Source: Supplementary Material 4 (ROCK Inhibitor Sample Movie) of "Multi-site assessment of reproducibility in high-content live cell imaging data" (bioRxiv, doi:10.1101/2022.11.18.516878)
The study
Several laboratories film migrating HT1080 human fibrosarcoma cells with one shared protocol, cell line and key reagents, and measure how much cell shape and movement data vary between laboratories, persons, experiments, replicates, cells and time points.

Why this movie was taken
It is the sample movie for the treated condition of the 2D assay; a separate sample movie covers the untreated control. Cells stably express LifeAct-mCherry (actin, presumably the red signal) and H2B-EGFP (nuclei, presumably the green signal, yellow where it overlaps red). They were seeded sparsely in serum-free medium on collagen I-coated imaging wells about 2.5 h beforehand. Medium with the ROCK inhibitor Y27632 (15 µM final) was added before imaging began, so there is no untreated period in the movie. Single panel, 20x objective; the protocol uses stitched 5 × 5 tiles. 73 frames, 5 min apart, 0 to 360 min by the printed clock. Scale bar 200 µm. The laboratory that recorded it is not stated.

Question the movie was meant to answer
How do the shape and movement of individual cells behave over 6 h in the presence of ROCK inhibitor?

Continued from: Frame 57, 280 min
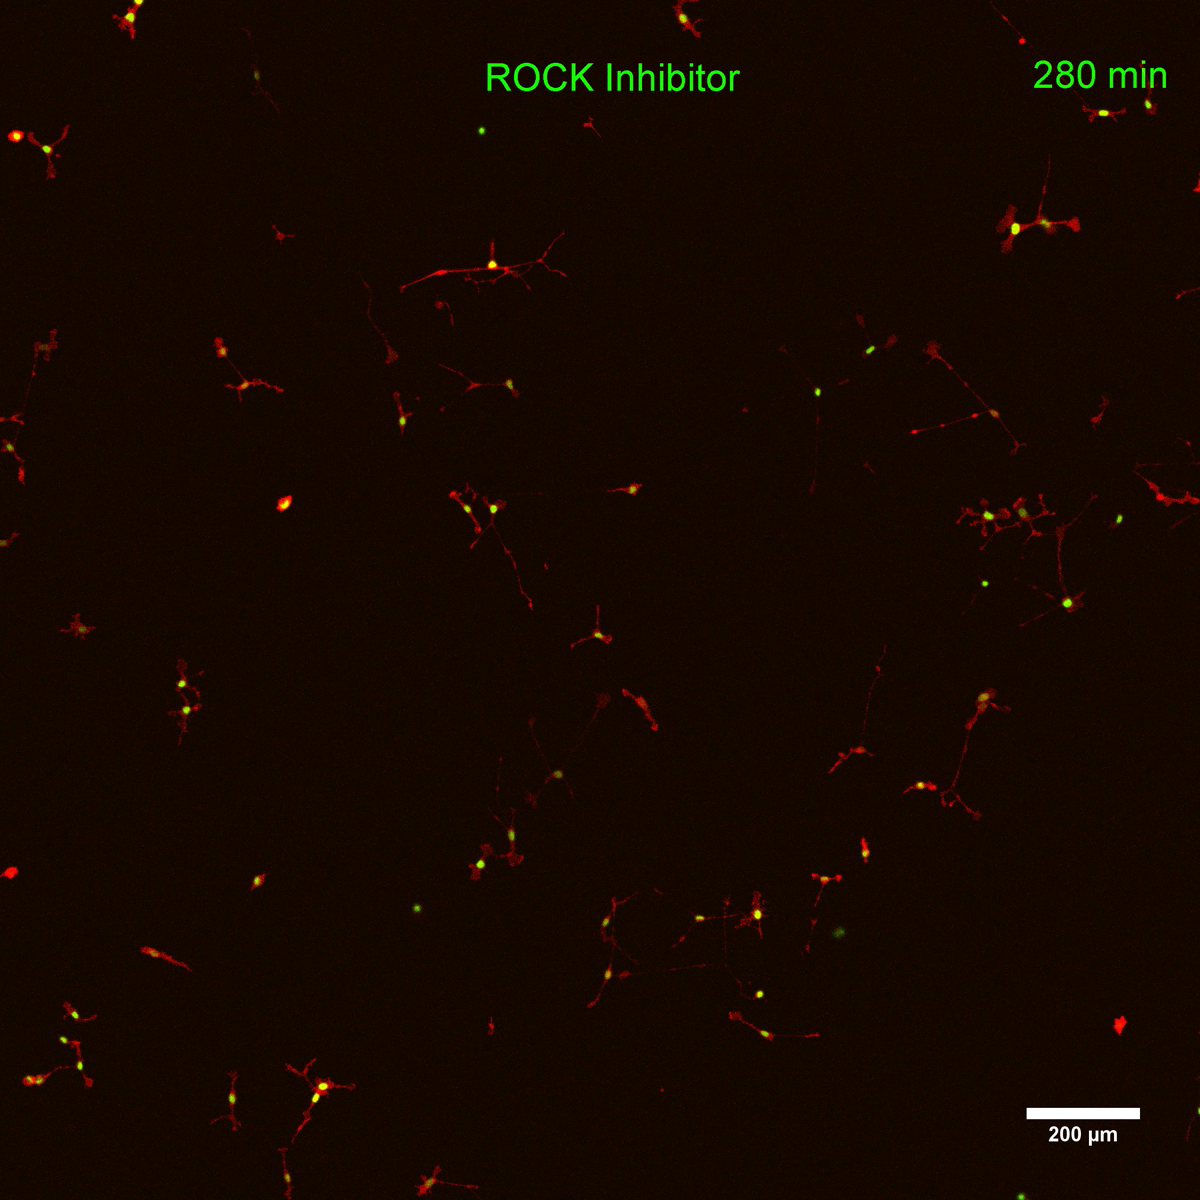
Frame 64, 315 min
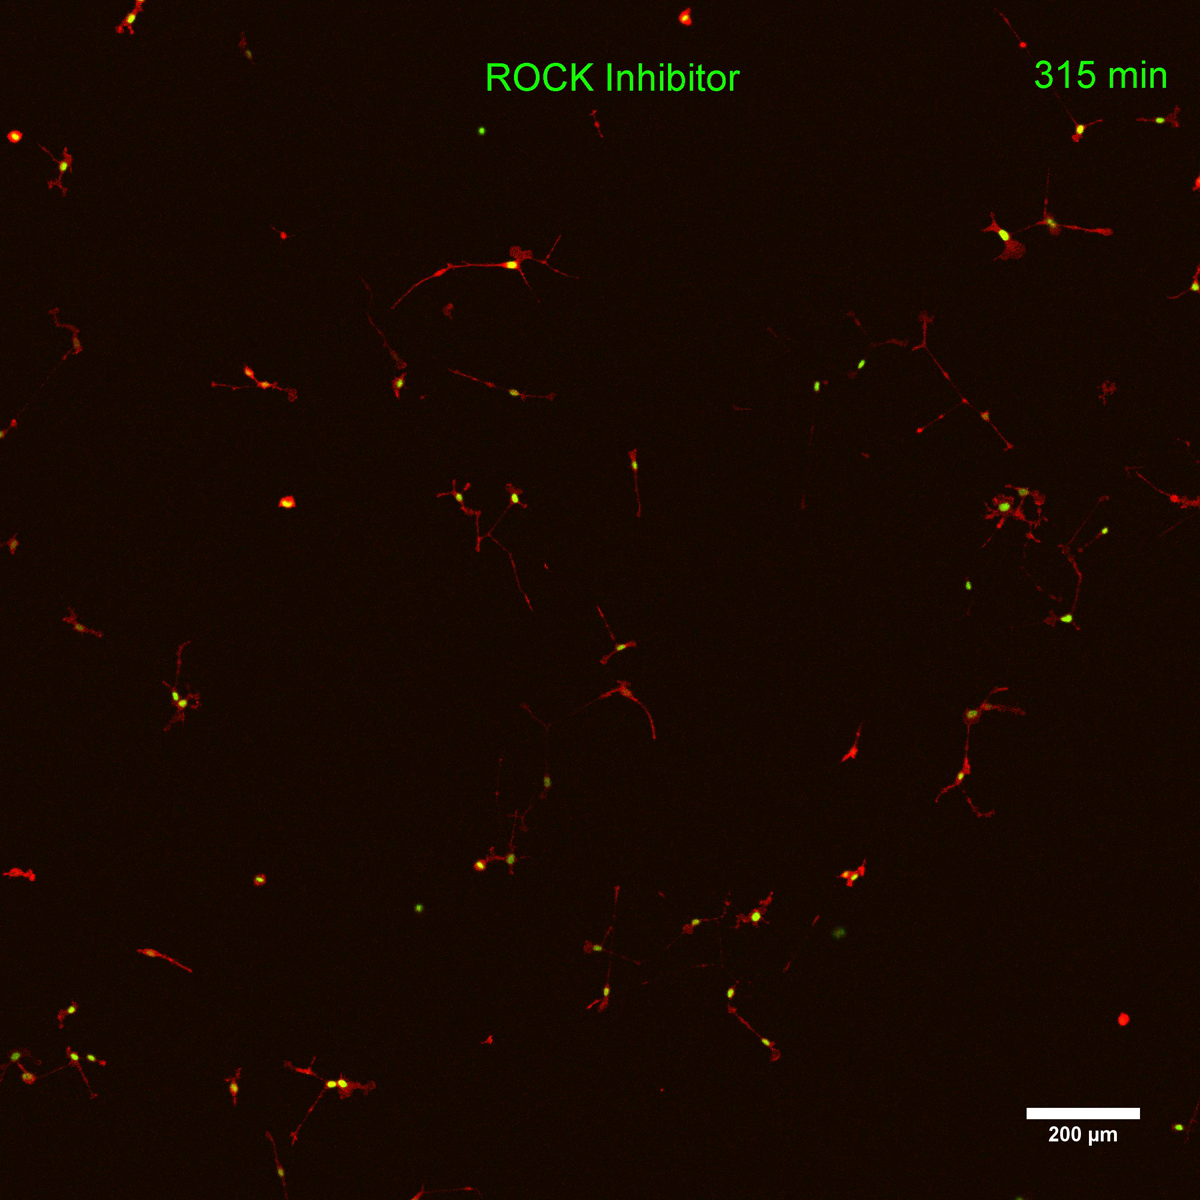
Linked sisters can now be seen to pull on each other. In the pair that split at 175-180 min, the nuclei move from about 70 to 100 µm apart along a straight thread until, between 310 and 315 min, one cell is drawn some 75 µm back toward its partner, leaving them about 35 µm apart. Its front probably lost adhesion while the link stayed loaded, so elastic recoil or residual myosin pulled it in. The thread has been visible since these cells first drew apart, so a late division bridge is likely here, though not proven. Two other sister pairs close up: the daughters of the 205-210 min division from about 47 to 18 µm, and those of the long mitosis to about 13-20 µm by 285-315 min.

Another dim three-armed cell straightens when an anchor goes: its rear fork disappears by 300 min, and it becomes a spindle with a new arm on the nuclear side.

The double-ended cell's nucleus drifts about 35 µm toward its branched side, where fine branches withdraw and a broad lobe forms, renewing the tilt without settling it. One lobed, LifeAct-bright cell becomes round again, so its lobes were not lasting respreading and may have been blebs.

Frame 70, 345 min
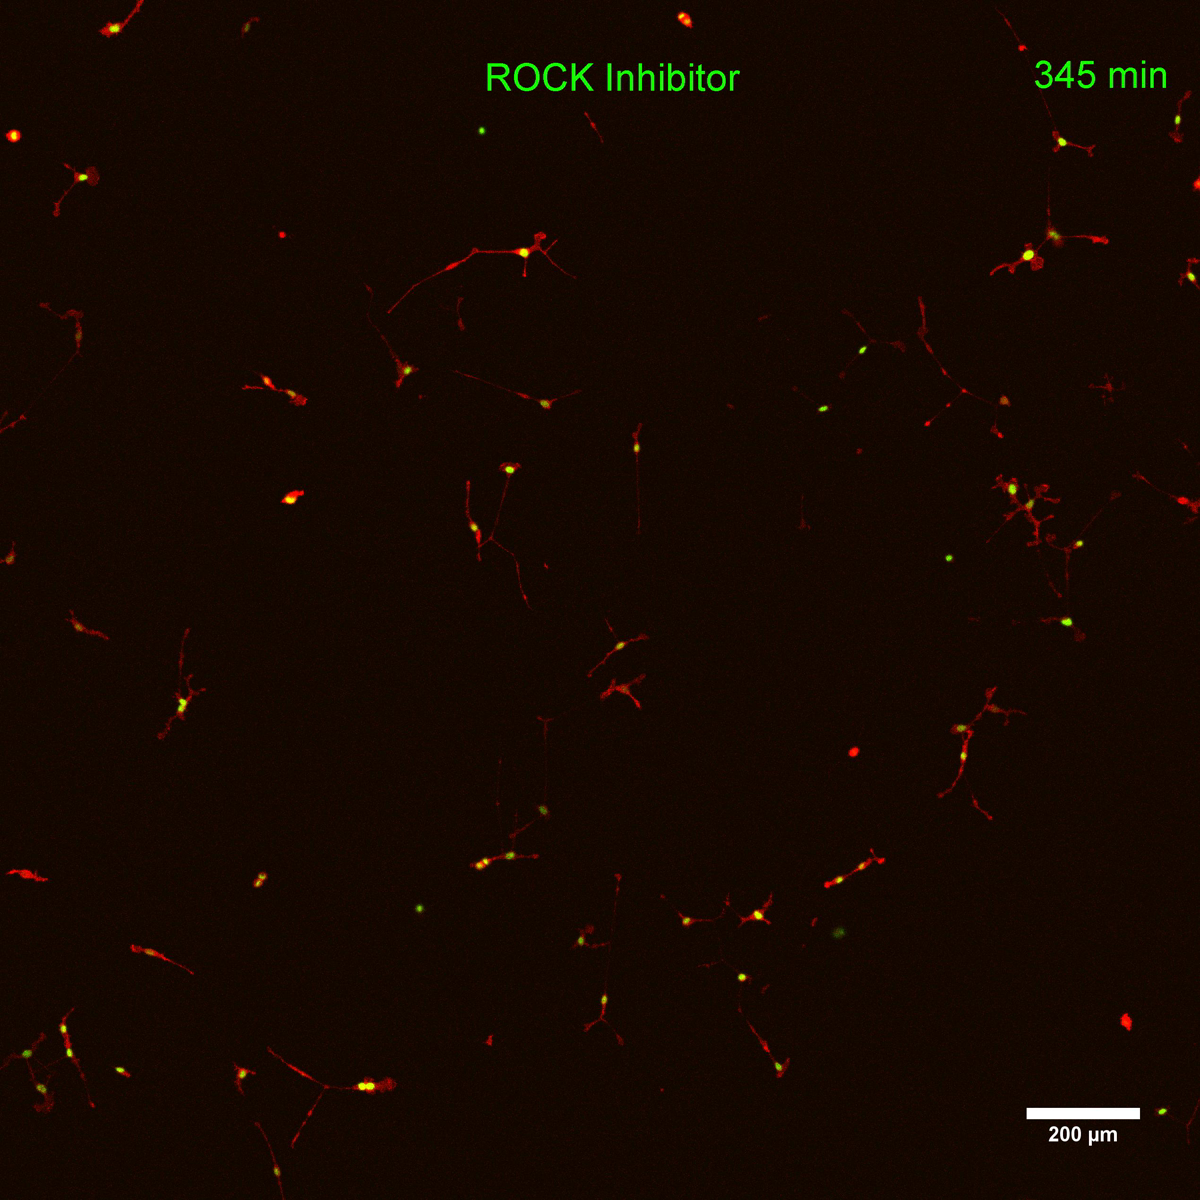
Two nuclei now migrate as one unit, which suggests some divisions end in a shared cell body. They descend from the sphere that split at 165-175 min, were about 40 µm apart at 220-245 min and have drawn together since. The pair moves together about 50 µm behind a single front, keeping about 15 µm apart and leaving two long rear arms anchored. A binucleate cell, from a furrow that stalled and regressed, is a reasonable guess because weak contraction can impair ring closure. In human fibroblasts, cells made binucleate by blocking the furrow early also migrate as single units [PMC5823655], but tightly attached sisters would look the same. The daughters of the 205-210 min division likewise bring their nuclei into contact by 325 min.

Cell contact elsewhere leads to separation: two unrelated cells that met at about 305-315 min stretch into a chain about 115 µm long with their nuclei parting. A small round cell splits its H2B by about 325 min.

Retraction varies in speed. A different dim cell shortens an arm of about 90 µm, most of it between 335 and 345 min. A LifeAct-bright spindle also rounds up by 335 min, perhaps entering mitosis or detaching.

The double-ended cell's nucleus drifts another 30 µm toward its branches while the opposite tip stays anchored, so its body advances without tail release.

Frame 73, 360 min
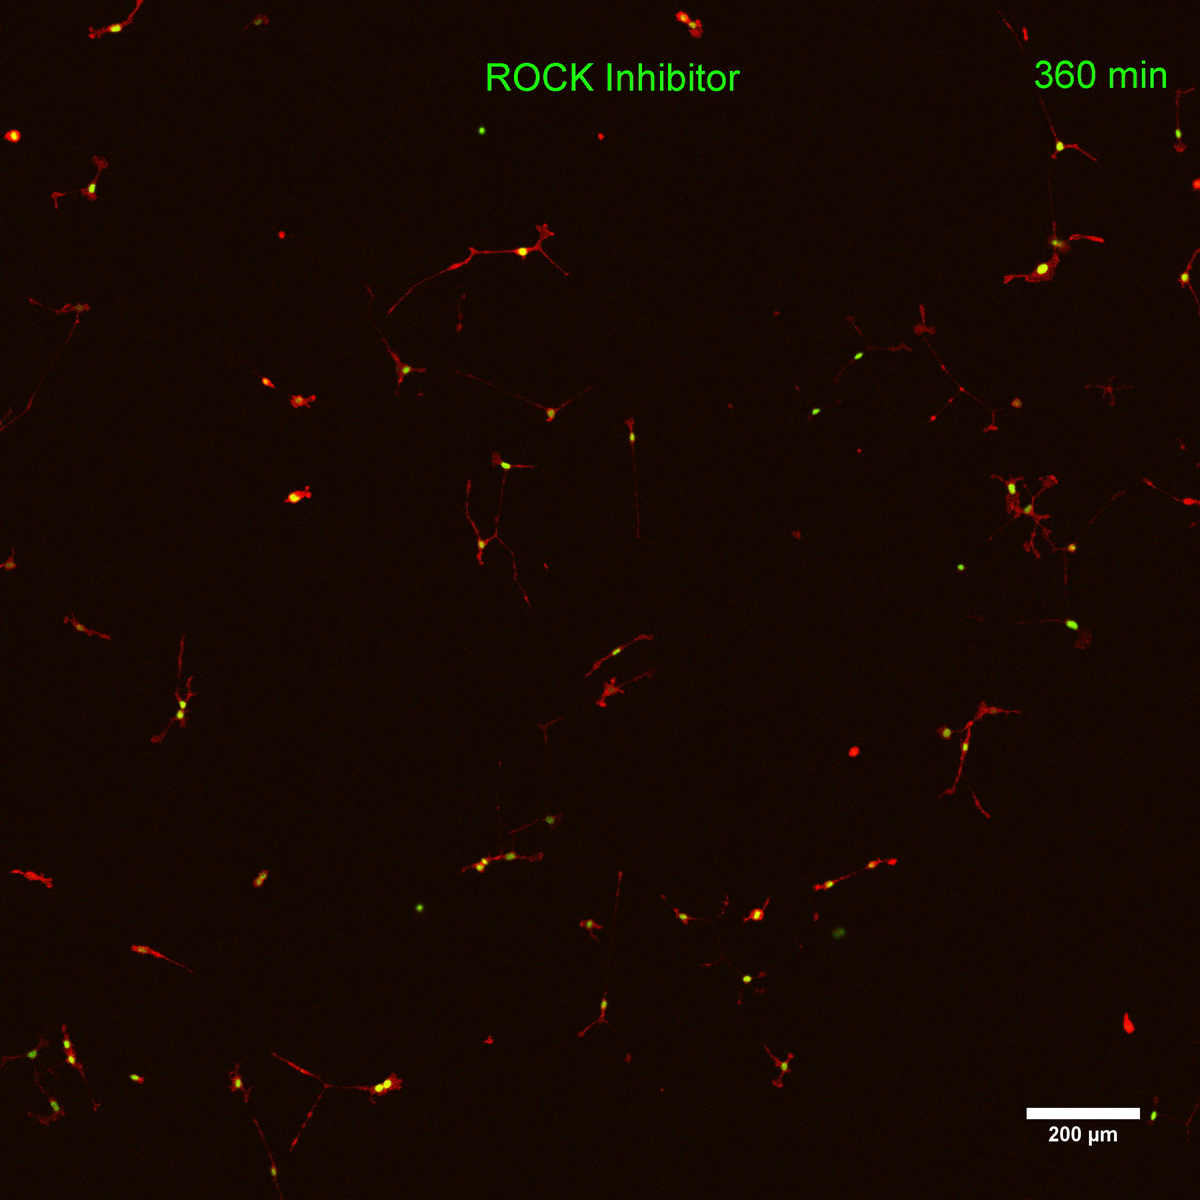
The same cycle of front spreading, nuclear advance and rear release is still running at 6 h, so the treated cells have not settled into one shape or stopped moving. One bright cell first broadens a lobe on one side, then its nucleus moves about 30 µm into it. A dim cell carries its nucleus about 50 µm into its front with a thin thread still anchored behind. Rear release can also be gradual: another cell's tail shortens from about 95 to 50 µm over 15 min, leaving a short, multi-armed cell.

The paired nuclei travel another 30 µm, still about 15 µm apart, with both rear arms anchored; this supports a shared cell body without proving it. In the chain of two cells that had met, nuclear spacing instead grows from about 45 to 85 µm along a thinning thread. The sisters pulled together at 310-315 min lose their visible link and both become compact.

A dim branched cell comes apart: its small nucleated body loses visible contact with its arms, which remain as a network some 200 µm across. A dim LifeAct-positive piece without visible H2B draws in its stalk, so local shortening may not need a nucleus. The double-ended cell's nucleus holds still, its tug-of-war unresolved. How much of this is due to Y27632 still needs the untreated movie.

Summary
HT1080 cells migrate by pushing actin-rich fronts over collagen, then pulling body and tail forward with myosin tension that ROCK normally sustains. At 0 min, already in Y27632, most cells are compact or have short arms. Long thin processes appear within the first hour or two, and branched cells remain common to 360 min. Fronts and nuclei keep advancing, while tails hold, collapse within 5 min (60-65, 135-140 min), shorten gradually or break (95-105 min). Strong shortening therefore persists, probably through residual myosin activity or elastic recoil. Broken tails and arms accumulate as pieces without visible H2B. One double-ended cell grows from 120 to over 300 µm by 115 min; its competing arms shift the nucleus without a lasting winner. Cells also switch between lobed, branched, spindle and round forms. Mitosis proceeds: H2B masses separate by 35, 75, 100, 120, 165, 175, 180 and 210 min, among others. Many daughters respread and pull apart; some sister nuclei draw back together. Threads form between sisters and also between unrelated cells that meet.

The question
The movie answers this largely by description, and the separate control sample gives a first comparison. Individual cells keep moving for 6 h, mostly by front spreading, nuclear advance in bursts and irregular rear release. The two samples start alike: actin-rich process lying more than 50 µm from a nucleus measures about 10 µm per nucleus in each. It rises to about 55-60 µm by 120-180 min with Y27632 but stays near 11 µm in the control. Visible pieces without H2B rise from 3 to about 30-47 here, against 2-6 in the control, although some may be joined by threads too thin to see. Nuclei move a median of about 22 µm per 30 min here and 16 µm in the control. Impaired rear retraction fits this, as Y-27632 also elongates trailing ends in migrating monocytes without slowing them on a plane [PMC4848558]. Frames at 0, 60 and 120 min show the gain in processes; 190 and 280 min show branching and competing arms; 360 min shows coexisting shapes. One movie per condition cannot give population rates or variation between experiments.

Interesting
1. Some divisions may end in a shared body. The daughters of the long mitosis that split at 165-175 min reach about 40 µm apart by 220-245 min, close to about 13 µm by 285 min, and travel together with nuclei about 15 µm apart to 360 min. Daughters of the 205-210 min division separate to about 59 µm and close to 16-18 µm. Furrow regression is plausible, but confidence is low to moderate because tightly attached sisters look alike. A membrane marker and lineage tracking, with and without drug, would test it.

2. Linked cells bear load, and a thread need not be a division bridge. Two unrelated cells that met at about 150 min draw a straight thread out to over 200 µm before it parts at about 260-270 min. Sisters from the 175-180 min division stay joined by a thread until one is drawn back 75 µm at 310-315 min. Tension is moderately certain; an unsevered bridge is likely only for the sisters. Midbody and tubulin markers, photoactivated cytoplasmic dye and laser cutting would separate bridge from tether.

3. Pieces without visible H2B persist and keep changing shape. One extends a front and tail at 115-140 min; another, the tail base of the same cell, is shed at about 115 min and still spreads and extends hours later. They may crawl and contract without a nucleus, as enucleated cells can on flat surfaces [PMC7500557]. Confidence is moderate, since thin tethers or dim H2B could be missed. DNA dye, high-resolution membrane imaging and Arp2/3 inhibition would test this.

